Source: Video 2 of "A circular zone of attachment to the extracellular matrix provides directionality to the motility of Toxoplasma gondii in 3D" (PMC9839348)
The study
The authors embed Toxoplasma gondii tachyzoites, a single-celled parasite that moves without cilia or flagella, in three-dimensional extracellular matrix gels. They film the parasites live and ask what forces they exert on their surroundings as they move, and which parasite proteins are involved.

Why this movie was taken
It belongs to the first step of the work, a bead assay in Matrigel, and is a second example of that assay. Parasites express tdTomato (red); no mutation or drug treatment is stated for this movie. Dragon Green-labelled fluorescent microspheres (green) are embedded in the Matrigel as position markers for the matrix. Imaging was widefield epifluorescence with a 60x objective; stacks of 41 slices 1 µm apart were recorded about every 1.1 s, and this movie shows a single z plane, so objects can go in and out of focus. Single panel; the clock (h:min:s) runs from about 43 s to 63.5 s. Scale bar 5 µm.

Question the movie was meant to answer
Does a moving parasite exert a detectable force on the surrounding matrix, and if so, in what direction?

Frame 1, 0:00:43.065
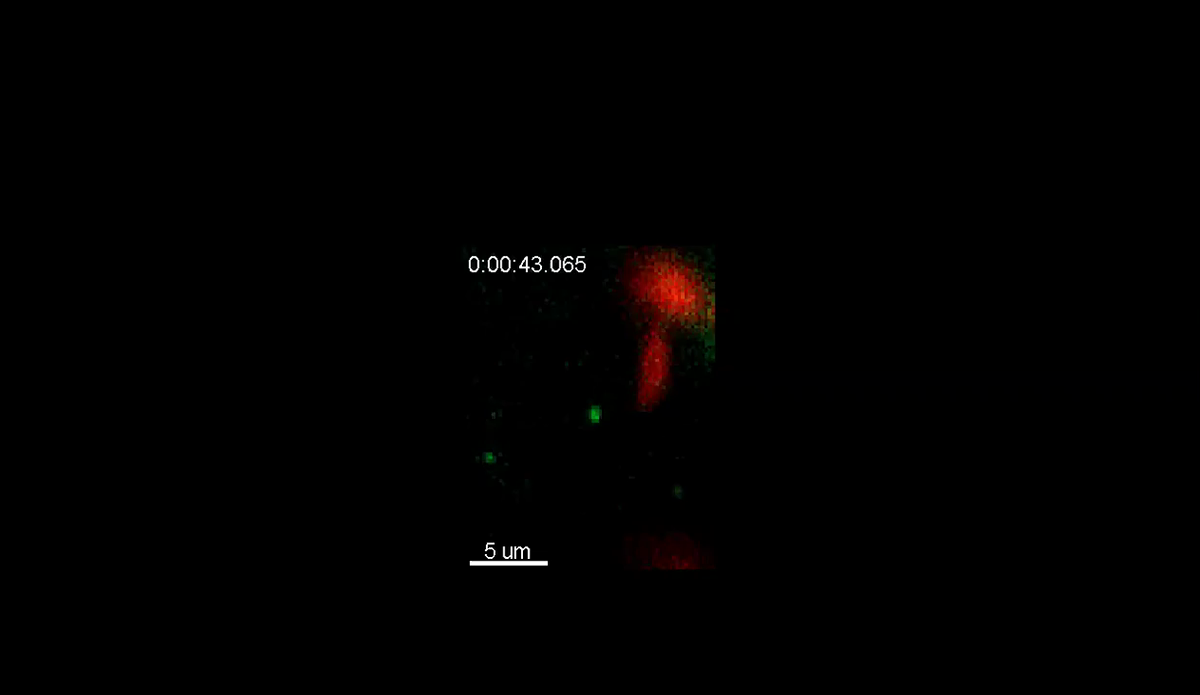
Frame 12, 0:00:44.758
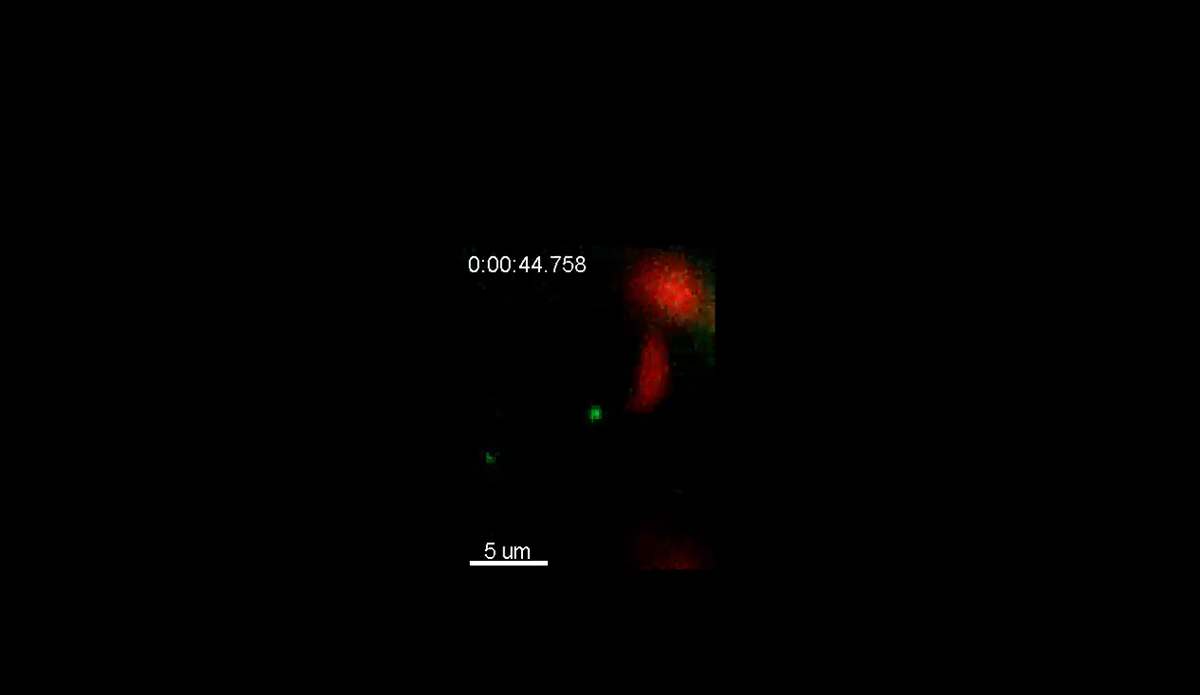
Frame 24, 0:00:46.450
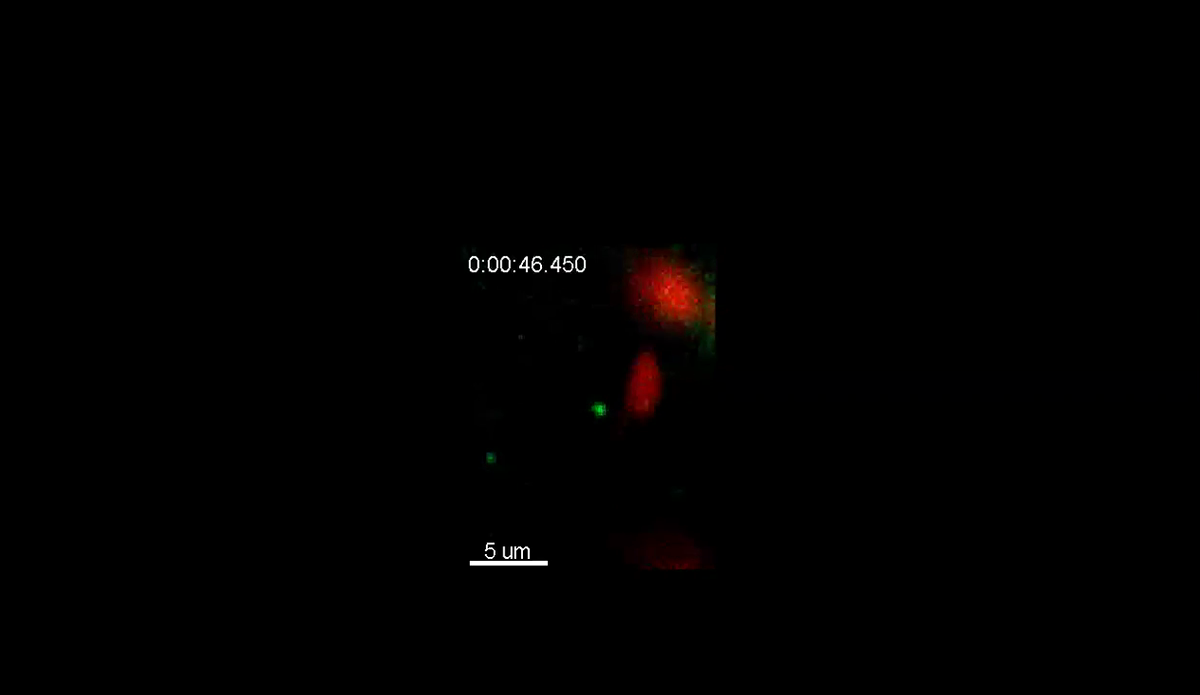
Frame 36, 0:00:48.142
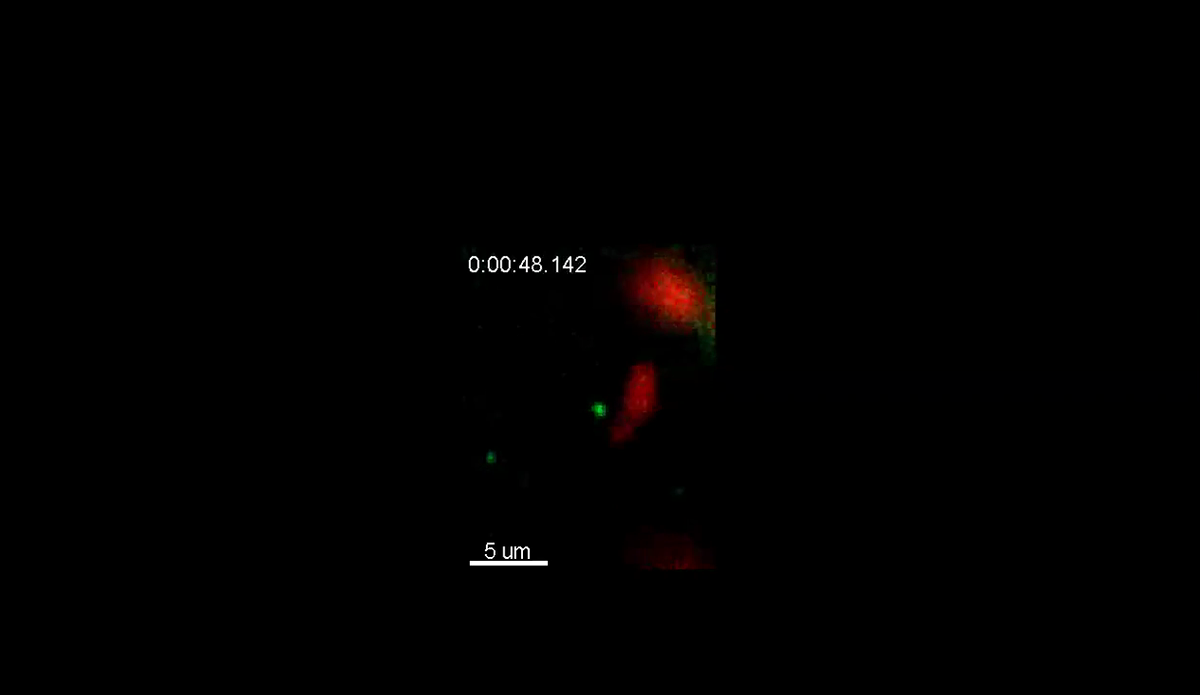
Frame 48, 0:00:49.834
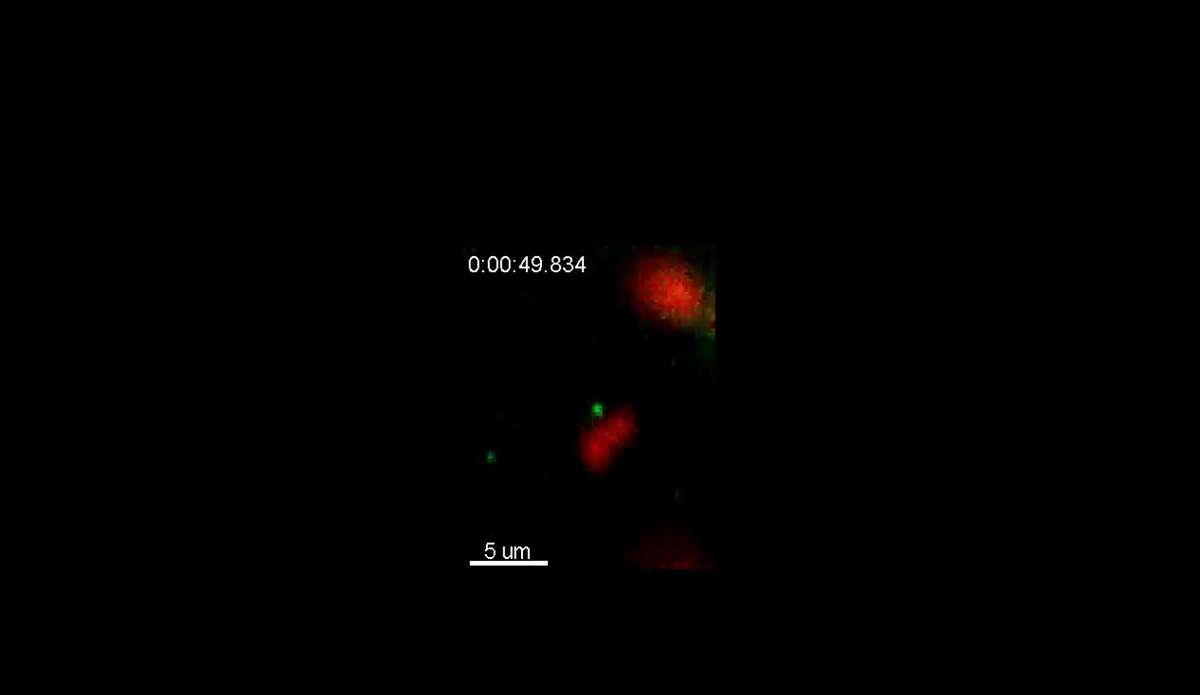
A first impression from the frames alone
The matrix is drawn inward and rearward before the cell body reaches the bead. Frames show the near bead holding still to 44.758 s, then moving about 0.3 µm by 45.604 s and about 0.45 µm in total by 46.450 s, toward the parasite and opposite to its later advance. The distant bead stays within a pixel. The shift points toward the mid-body, not the visible tip or the place where a waist appears later. Rearward drag is expected from myosin A acting on actin-linked adhesins. A clear inward component, transmitted through about 2 µm of gel, is not explained by simple backward treadmilling. Inference: the parasite may draw matrix toward a site around its circumference.

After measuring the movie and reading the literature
Moving Toxoplasma pulls nearby gel toward itself
A bead in the gel near a gliding Toxoplasma parasite jumps about 0.4 micrometres toward it before the visible cell arrives, which is the matrix pulling that the source paper made this movie to show.

Some questions cannot be answered with these files: the bead's 3D position, whether a constriction sat outside the plane when it jumped, and what myosin A or adhesin mutants do in this bead assay. This bead's direction also does not match the waist seen later.

Toxoplasma glides by linking internal actin and myosin to adhesins that grip its surroundings. The movement reported by the first reader is real, in 1 of 1 near bead. The movie contains 15 clock steps, each shown about six times. The bead shifts 0.39 µm by 45.604 s and 0.47 µm by 46.450 s, while the distant bead never steps more than 0.086 µm. The visible cell edge was still 2.3 to 1.8 µm away.

The behaviour repeats in Video 1. During the main advance 6 of 16 beads within 6 µm were drawn in by more than 0.1 µm, against 0 of 13 beyond 8 µm. Beads behind the cell moved forward and one ahead moved back. Beside an immobile parasite, 0 of 7 moved inward. Two results go the other way: during the cell's first 2.6 µm of travel no near bead was drawn in (0 of 9), and a later window showed as many beads going out as in. Pulling is therefore intermittent in this cell, as the paper says of its fibrin maps, but I chose the windows after seeing the data.

The reader's reasoning is weaker than the conclusion. The bead moves almost exactly opposite to the cell's net path (cosine -0.997), 42-71° off the later waist. Since the bead lies close to the path, inward and rearward coincide, so this bead cannot exclude rearward drag. It then stays displaced rearward, away from the in-plane body, and about 0.2 µm remains at the last frame. A rearward bias is not supported by Video 1 (+0.034 ± 0.041 µm, slightly forward), so the oddity may be specific to this bead, an out-of-plane ring, or pushing by the passing body.

The source paper reports the finding: beads in Videos 1 and 2 were pulled toward moving parasites. It goes on to map inward pulling at a constriction, reports no detectable deformation by TgMyoA or TgMIC2 knockouts and proposes a circumferential attachment zone. That is the reader's inference, and the suggested test was largely done.

Verdict: pull toward the cell is seen; its cause is untested here. What is new is only the measurement of one bead.

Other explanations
1. Rearward drag without a ring. Contribution to this bead about 30%; as the only force under 10%. For: this 1 bead moves within about 5° of exactly rearward to the net path and stays so. Against: in Video 1 the 16 near beads show no rearward bias, mean along the path +0.034 ± 0.041 µm (positive is forward), and beads behind the cell move forward; the paper finds no anterior-to-posterior bias at constrictions. In this movie rearward and inward nearly coincide, so the first reader's exclusion of rearward drag fails here.
2. Steric push by the cell body. For the initial jump under 5% (motion is toward the cell across a gap). For the outward offset at 49.8-52.4 s about 40%: cell edge 0.7 µm from bead centre.
3. Drift, registration or compression artefact: under 3%. The distant bead and neighbouring parasite do not share the jump.
4. z shift appearing as lateral motion: about 5%. Intensity stable; shape changes; no stack to test it.
5. Bead jumps next to any parasite: under 5%. 0 of 7 beads beside the immobile parasite moved.

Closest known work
PMC9839348 (source, opened): nearest. Same movie, same observation, and the first reader's inference is its central claim. Left as new: only numbers for this one bead, its alignment with the path, and incomplete return by the last frame.
PMC12884444 (opened at keyword passages): Plasmodium sporozoite traction force microscopy on bead-marked planar gels; distinct force foci, lower without the adhesin TLP. Different species and geometry.
PMC5242020 (opened at keyword passages): Toxoplasma surface-bead translocation and 3D motility of mutants; beads on the cell, not in the matrix.
PMC11934331 (opened at keyword passages): hits only in its reference list.
PMC6893294 and PMC11631758 (abstracts only): ring junction with traction during host cell invasion; model of surface actin flow.

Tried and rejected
A check used wrong bead seeds and a check a wrong scale (timestamp taken for scale bar); both redone. A check's early-window null used the mover's later position, so it was not a fair control; a check repeats it with the position at that time and adds the immobile parasite. Result: early advance still gives no inward motion (0 of 9), which counts against continuous pulling. Video 1 windows were chosen after seeing stepwise data, beads are not independent, and several windows were tested, so p values (0.006-0.009 with mid or end position, 0.074 with start position in the main window; 0.03-0.09 in the last) are descriptive. The idea of a general rearward bias was tested in Video 1 and not supported. Pulling toward the mid-body was not established: the path fits the bead's direction better than the body centre.

